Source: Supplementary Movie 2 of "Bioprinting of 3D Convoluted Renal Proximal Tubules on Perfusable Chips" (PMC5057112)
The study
The authors print an ink in a gelatin-fibrin matrix, remove it to leave an open channel, seed the channel with immortalised human proximal tubule epithelial cells (PTEC-TERT1) and perfuse it with medium on a chip. They study the cells' form and function and test a kidney-toxic drug.

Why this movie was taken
To follow printed, perfused tubules during development and drug testing. Three time lapses play side by side, in transmitted light with no fluorescent marker, apparently from the in-incubator microscope named in the methods. Left: Day 12, labelled maturing tubule, fed 1% serum. Middle: Day 25, labelled mature tubule, serum removed for 10 days. Right: Day 26, labelled drug infusion, while 50 µM cyclosporine A is introduced. Each has one image every 30 s over 15 h, played back in about 45 s. Tubule diameter about 550 µm; no scale bar or clock. Whether all panels show the same tubule is not stated.

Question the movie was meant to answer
How do the cells lining the tubule look and behave at each stage, and does anything change during drug infusion?

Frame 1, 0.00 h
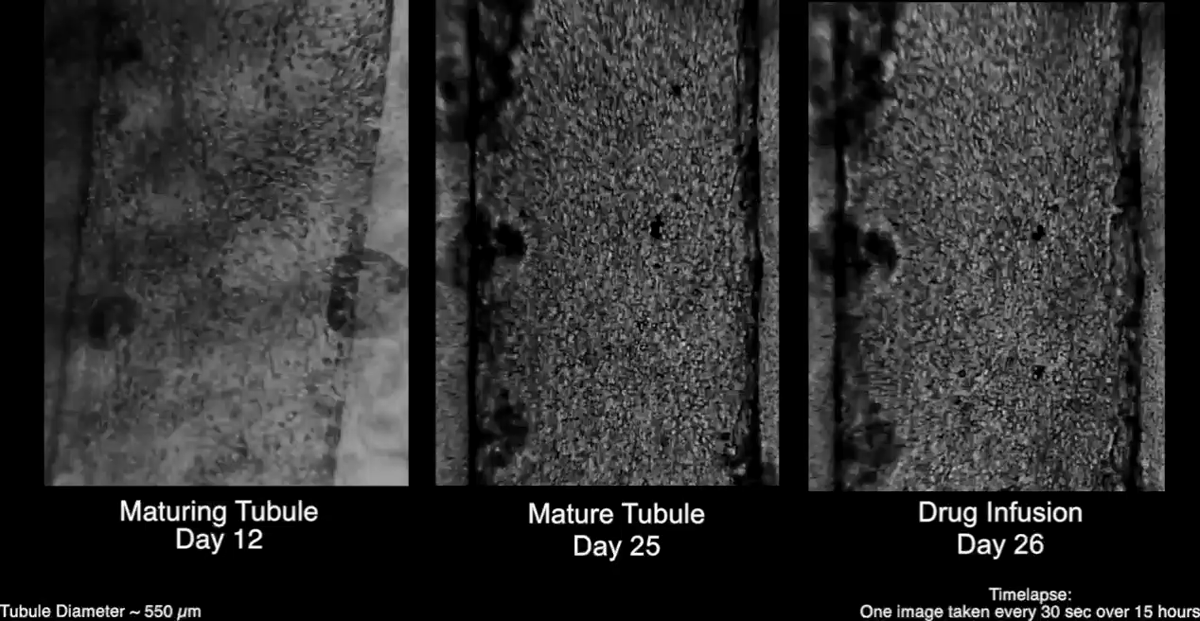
Human proximal tubule cells line an open channel in a gelatin-fibrin matrix, with their apical faces toward the perfused medium and their basal faces on the gel. In the kidney, this epithelium is a polarised, junction-sealed sheet that reabsorbs water, salts, glucose and filtered protein, driven by basolateral Na⁺/K⁺-ATPase and aided by a brush border and apical endocytosis. It also takes up many drugs, which makes it a common site of toxicity. The movie compares a lining still maturing in 1% serum, one held without serum for 10 days, which should favour quiescence, and one receiving cyclosporine A, which in other work stresses these cells and can open their junctions.

At day 12 the lining looks uneven: distinct, elongated cells crowd near one wall, while elsewhere cell outlines are faint, partly because of uneven focus. By day 25 small, closely packed cells, visible by refraction at their edges, fill the tubule from wall to wall, as expected of a confluent epithelium. The day 26 lining is equally dense, with no obvious gaps as infusion begins. It shares the dark clumps along one wall with day 25, so these two are probably the same tubule. The clumps may be piled-up or dead cells. Barrier function and polarity cannot be read from this image.

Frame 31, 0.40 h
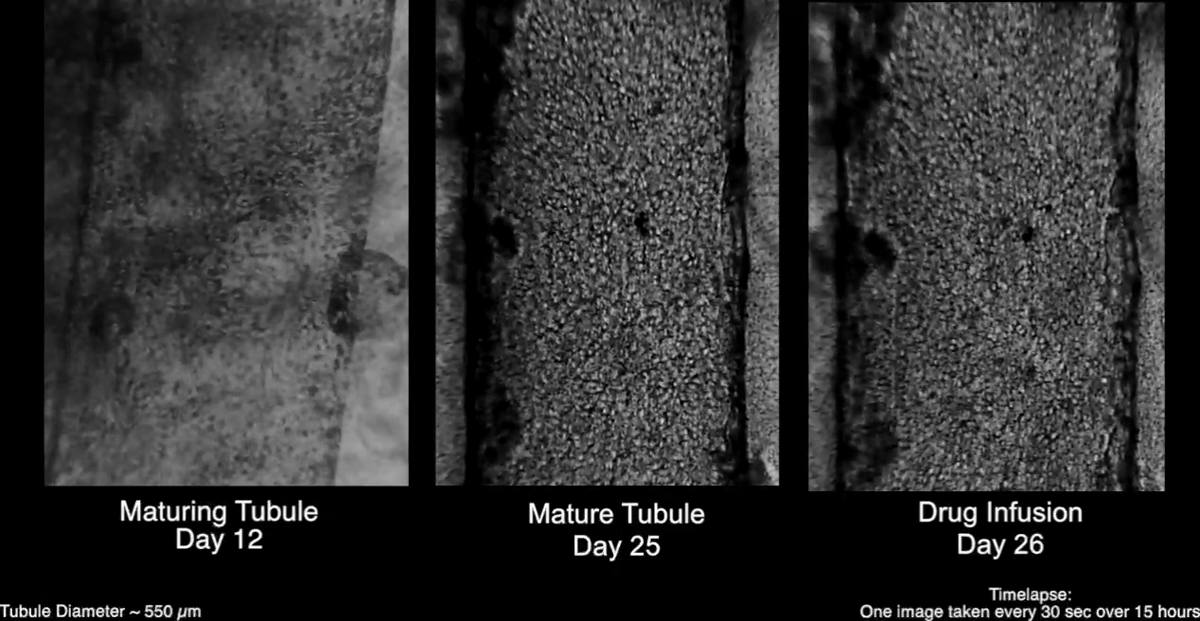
A small dark body travels over the day 25 epithelium, covering about 45 µm along the tubule in these 24 minutes while the cells beneath stay packed from wall to wall. It is probably a shed cell or cluster pushed over the apical surface by perfusion, though a motile cell on top is possible. The mid-lining clump keeps its place among its neighbours, so it is probably attached.

Both older tubules also settle. The day 25 lining and far wall shift about 25 µm sideways, but the near wall only about 6 µm, and day 26 does the same more weakly. Such unequal movement isn't pure stage drift; relaxing gel or a focus change at the start of recording would explain it. Either can make cell edges look rounder and the wall doubled, so this isn't evidence of cells rounding up.

The day 26 lining stays continuous, with no new gaps or shed cells. That doesn't show cyclosporine is harmless: when it reached these cells is unknown, and in other kidney epithelial cells its toxicity was not explained by blocking calcineurin's NFAT pathway (PMC8819135) and could begin without changing cell outlines.

At day 12, the elongated outlines near the wall have blurred into dots, so the cell shape described earlier may partly reflect focal plane.

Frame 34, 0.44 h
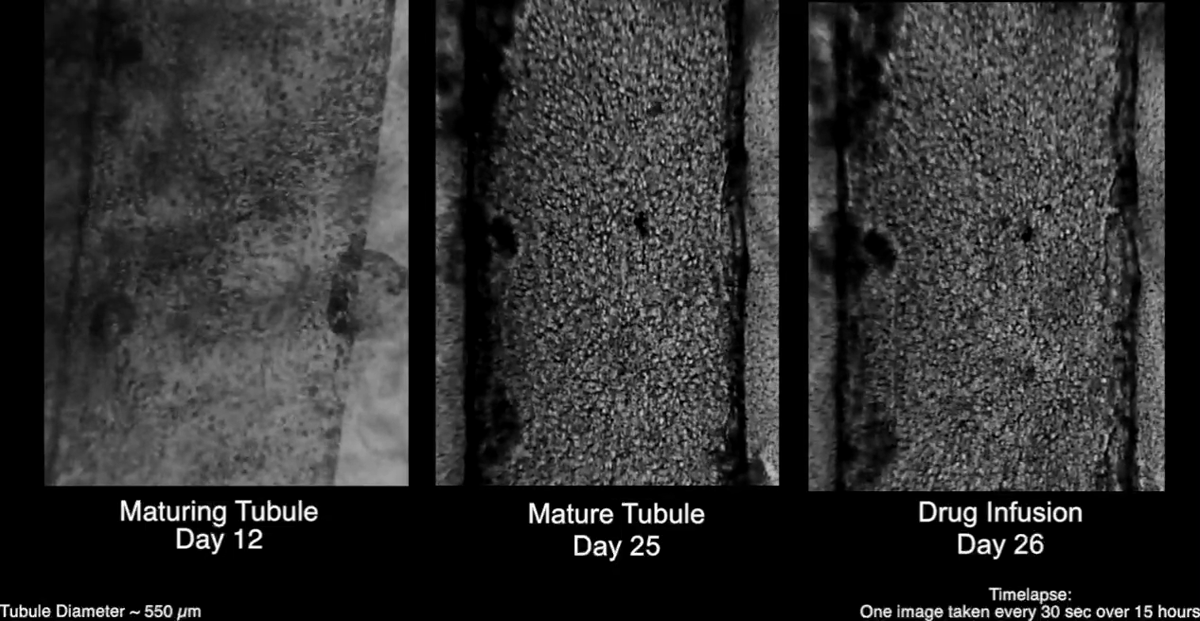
None of the three epithelia visibly changes in these two to three minutes, and little would be expected. Epithelial cells in other confluent sheets typically crawl at micrometres to perhaps 20 µm per hour, so a cell here would move less than about 1 µm, too little to detect at this magnification. Stillness over this interval therefore can't separate a quiescent lining from a slowly migrating one.

The day 25 cells keep their packing and their positions around the dark mid-lining clump. The slight differences in brightness at cell edges are no larger than frame-to-frame flicker, so they are not evidence of cells changing shape. The clump's fixed position again fits attachment to the lining.

The cyclosporine-infused lining keeps its continuous cover, with no visible shedding or retraction. Early effects such as calcineurin inhibition or altered mitochondrial function could already be under way without changing cell outlines.

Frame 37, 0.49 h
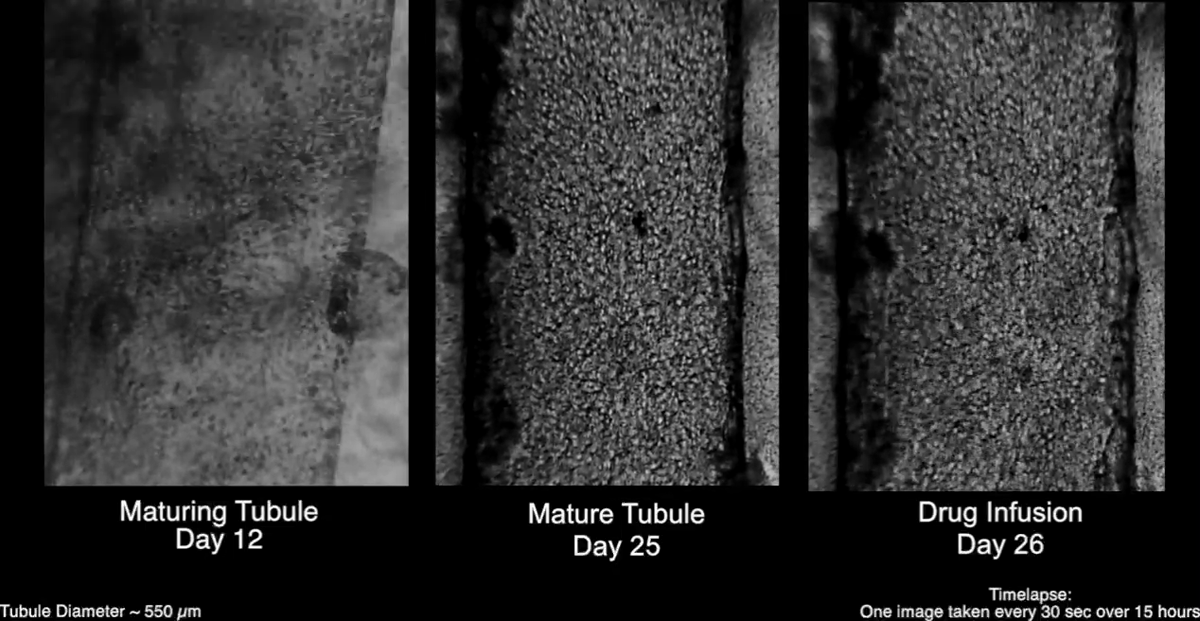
The three epithelia show no visible biological change over these three minutes. The cyclosporine-exposed lining stays continuous, and its small dark mid-lining clump keeps its place among its neighbours. The clump beside the wall merges into the surrounding shadow, but focus and shading change along that whole side, so this is not evidence of cells detaching or dying.

Along the opposite wall of the day 26 tubule, a thin inner line runs apart from the outer dark edge in places. It could be the epithelium lifting from the gel, or simply the curved side of the tube seen through its depth. The line is already there at the start of the interval and does not widen, and day 25 shows a milder doubling without drug, so it can't be credited to cyclosporine. Progressive widening would be a more telling sign of lost adhesion.

The day 25 cells keep their packing, and day 12 shows only fluctuating sharpness and brightness.

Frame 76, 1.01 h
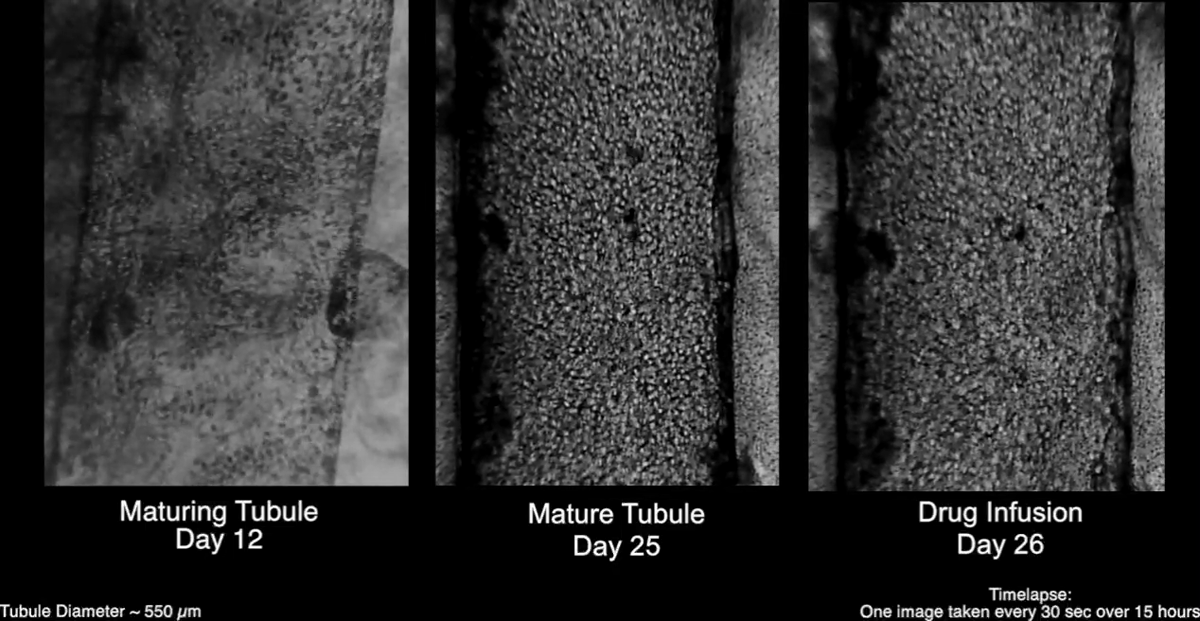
A small dark body on the day 25 lining travels along the tubule while the epithelium beneath keeps its packing. It advances toward the mid-lining clump, covering roughly 95 µm in half an hour and growing fainter. The lining carries the clump about 15 µm sideways with it as the tubule goes on settling, but the body moves along the tubule relative to both, so its movement is real. A smaller dark piece also becomes separate on the clump's far side, about 30 µm ahead of it, so the clump may itself be shedding.

At about 180 µm per hour, the body outpaces typical migration in a confluent epithelium, yet freely suspended material would probably be swept away by perfusion far sooner. It is probably a shed cell or debris loosely held at the apical surface and nudged along by flow, though flow direction isn't shown and an overlying motile cell remains possible. No gap marking its origin is visible.

The cyclosporine-exposed lining stays continuous, and the inner line at its wall does not clearly widen, giving no support for progressive detachment. At day 12, dark cell profiles move a median of about 5 µm against about 1 µm in the older linings, a first sign of a more motile layer, although focus is still sharpening there.

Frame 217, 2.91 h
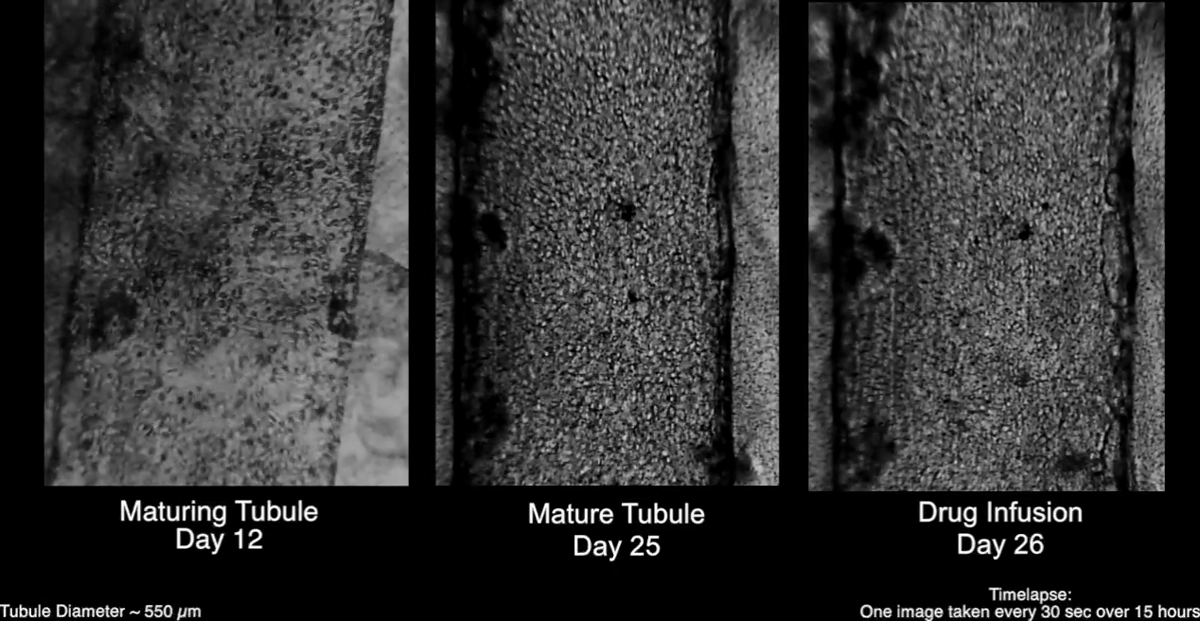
Loose dark bodies travel in steps over the linings of both older tubules while the epithelia beneath stay continuous. On the cyclosporine-infused lining, a dark body appears at about 1.9 h near the inner-lined wall and moves roughly 250 µm along the tubule. It leaps about 90 µm within a minute and a half, just as the whole lining shifts about 5 µm sideways, rests, then steps again from about 2.4 h during another such shift. Crawling can't explain that leap; a shed cell or cluster pushed by a pulse of perfusion probably does.

Day 25 shows similar traffic without drug. Its first body reaches the mid-lining clump near 2 h and merges with it, while the piece that left the clump's far side runs about 120 µm onward and slows. All travel the same way along the tubule, which favours flow, so this is no evidence of cyclosporine toxicity.

The inner line at the drug-exposed wall becomes a clearer, scalloped outline, closed at its ends, which could be lifted epithelium, but the cell texture changes too, so focus may explain its new sharpness.

At day 12, dark cells become countable in the pale patch near the wall, but they do so by similar amounts elsewhere as focus sharpens, so this isn't local filling. Individual profiles do move, by a median of about 8 µm in an hour.

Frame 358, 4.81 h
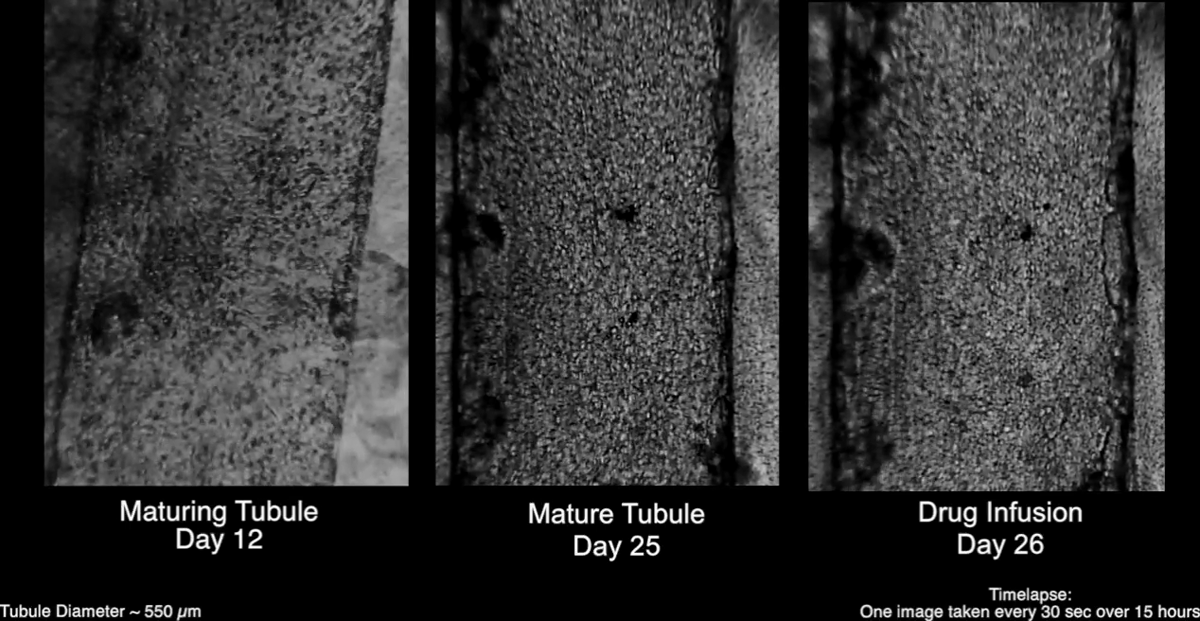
The day 12 epithelium is still rearranging, while the two older linings hold their packing. Dark profiles in the maturing tubule move a median of about 8 µm in an hour, the fastest tenth about 18 µm, with some persistence of direction. In the older linings the median is 1 to 2 µm, and structures in the day 12 gel move far less than its cells, so drift and focus don't account for the difference. Elongated profiles recur among rounder ones near the wall, as in a looser, serum-fed layer that still migrates. In other epithelia, jammed monolayers stop exchanging neighbours, which lets their junctions mature (PMC7404176); the older linings look like that state.

The loose bodies slow or stop. On day 25 the leading one advances only about 35 µm in 1.9 h. On day 26 the body drifts about 40 µm toward the inner-lined wall, reaches it by about 3.3 h and stays lodged there at the edge of the view. Nearby fixed clumps show that the sheet itself isn't sliding.

The cyclosporine-exposed lining shows no gaps or mass shedding, and its inner wall line doesn't widen. Day 25's wall line also becomes more distinct without drug, which weakens the lifting interpretation.

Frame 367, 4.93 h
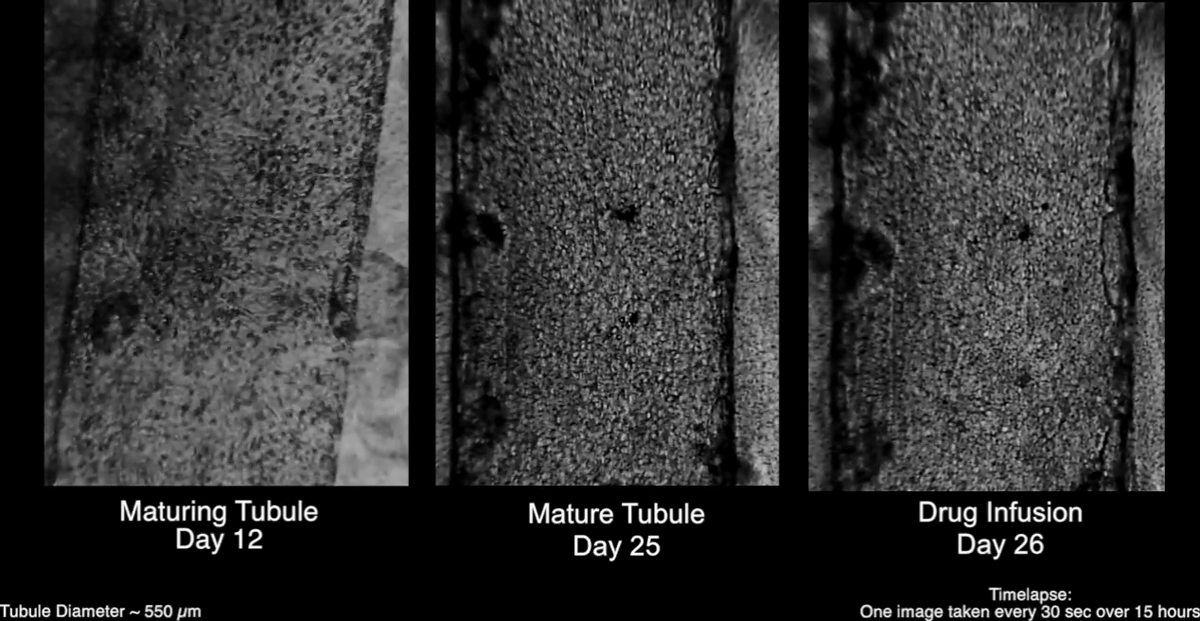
The two older epithelia don't visibly reorganise over these seven minutes. The cyclosporine-exposed lining remains a continuous sheet, and its mid-lining clump and small neighbour shift together by only about 3 µm. The near wall stays still, so this is not stage drift; it belongs to the small sideways shifts this tubule has been making repeatedly. The formerly mobile body stays lodged beside the inner-lined wall, where it came to rest more than an hour ago.

The inner line at the drug-exposed wall looks crisper, yet the space behind it doesn't widen, so adhesion to the gel shows no progressive loss. Day 25 likewise keeps its packing and both dark bodies in place.

At day 12, dark profiles shift by a median of about 1.4 µm, against 0.3 to 0.5 µm in the older linings. That is close to the limit for so short a time, but it fits continued migration of this layer at 8 µm or so per hour.

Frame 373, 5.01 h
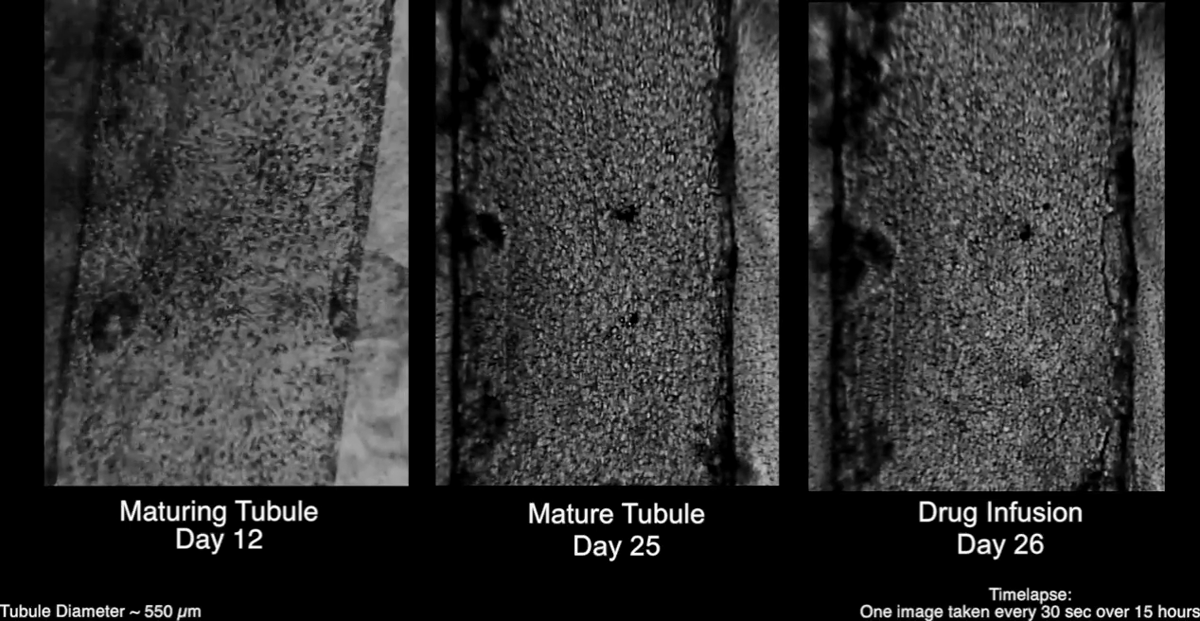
None of the three epithelia reorganises visibly in these five minutes. In the maturing day 12 lining, the rounder dark cells, the elongated profiles among them and the wall clump keep their arrangement, while the tone of the whole panel rises and falls, as flicker would. Its profiles shift by a median of about 1 µm, against 0.2 to 0.3 µm in the older linings, so neighbours do not shuffle within minutes but slow migration continues to be the better reading than a static layer.

The day 25 and cyclosporine-exposed cells keep their packing, and the dark bodies on both linings stay in place. The inner line at the drug-exposed wall has not moved inward, so there is still no sign of progressive lifting from the gel.

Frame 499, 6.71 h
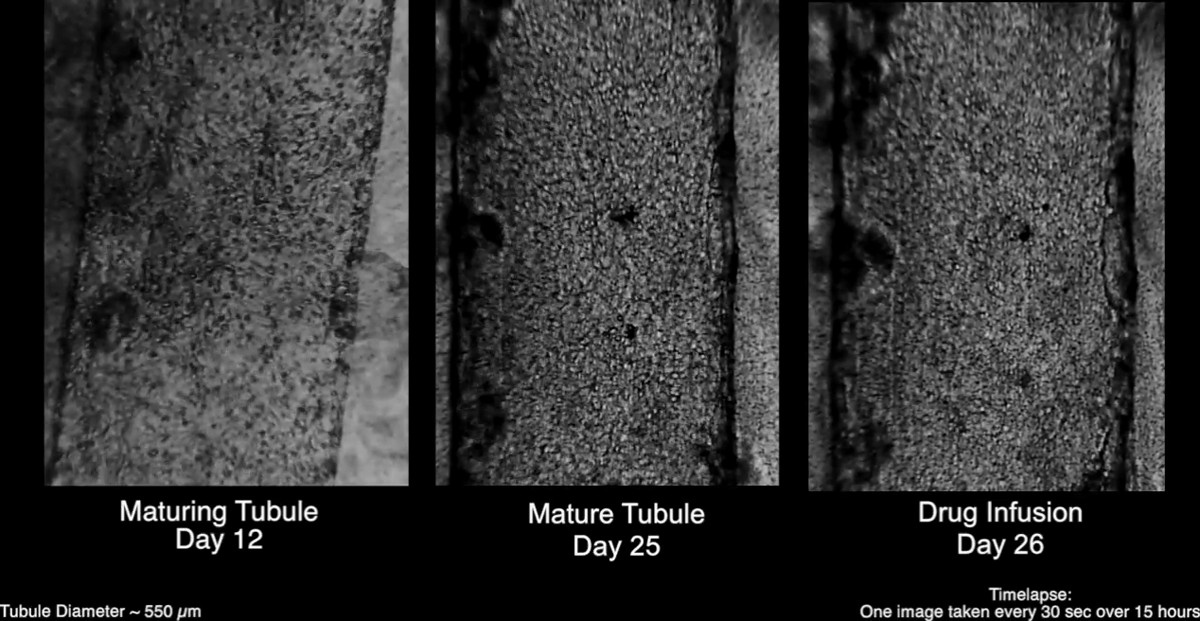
The maturing day 12 epithelium keeps exchanging neighbours, while the older linings hold their packing. Its dark profiles move a median of about 8 µm in an hour, the fastest tenth near 18 µm, roughly ten times the movement in either older lining. Over the same 1.7 h a loose group of dark cells in mid-lining draws into a narrower column and the far-wall clump loses its upper extension. Such motility suits a serum-fed layer whose contacts are probably still maturing. The paler zone's edge roughly meets a straight tone step in the gel outside, so its paleness may come from optics or gel structure, not sparse cells.

At day 25, the leading loose body creeps about 25 µm farther from the fixed clump. From about 5.8 h it also flicks backward by some 10 µm roughly every 15 minutes and returns within a couple of minutes, while the cells under it stay put. That is how a tethered shed cell would swing in briefly changing flow, and unlike crawling.

The cyclosporine-exposed lining remains continuous. Its clump stays among its neighbours, the body lodged at the wall doesn't move on, and the inner wall line doesn't widen, so no drug-related retraction or shedding is visible; subtler junctional or metabolic injury can't be excluded.

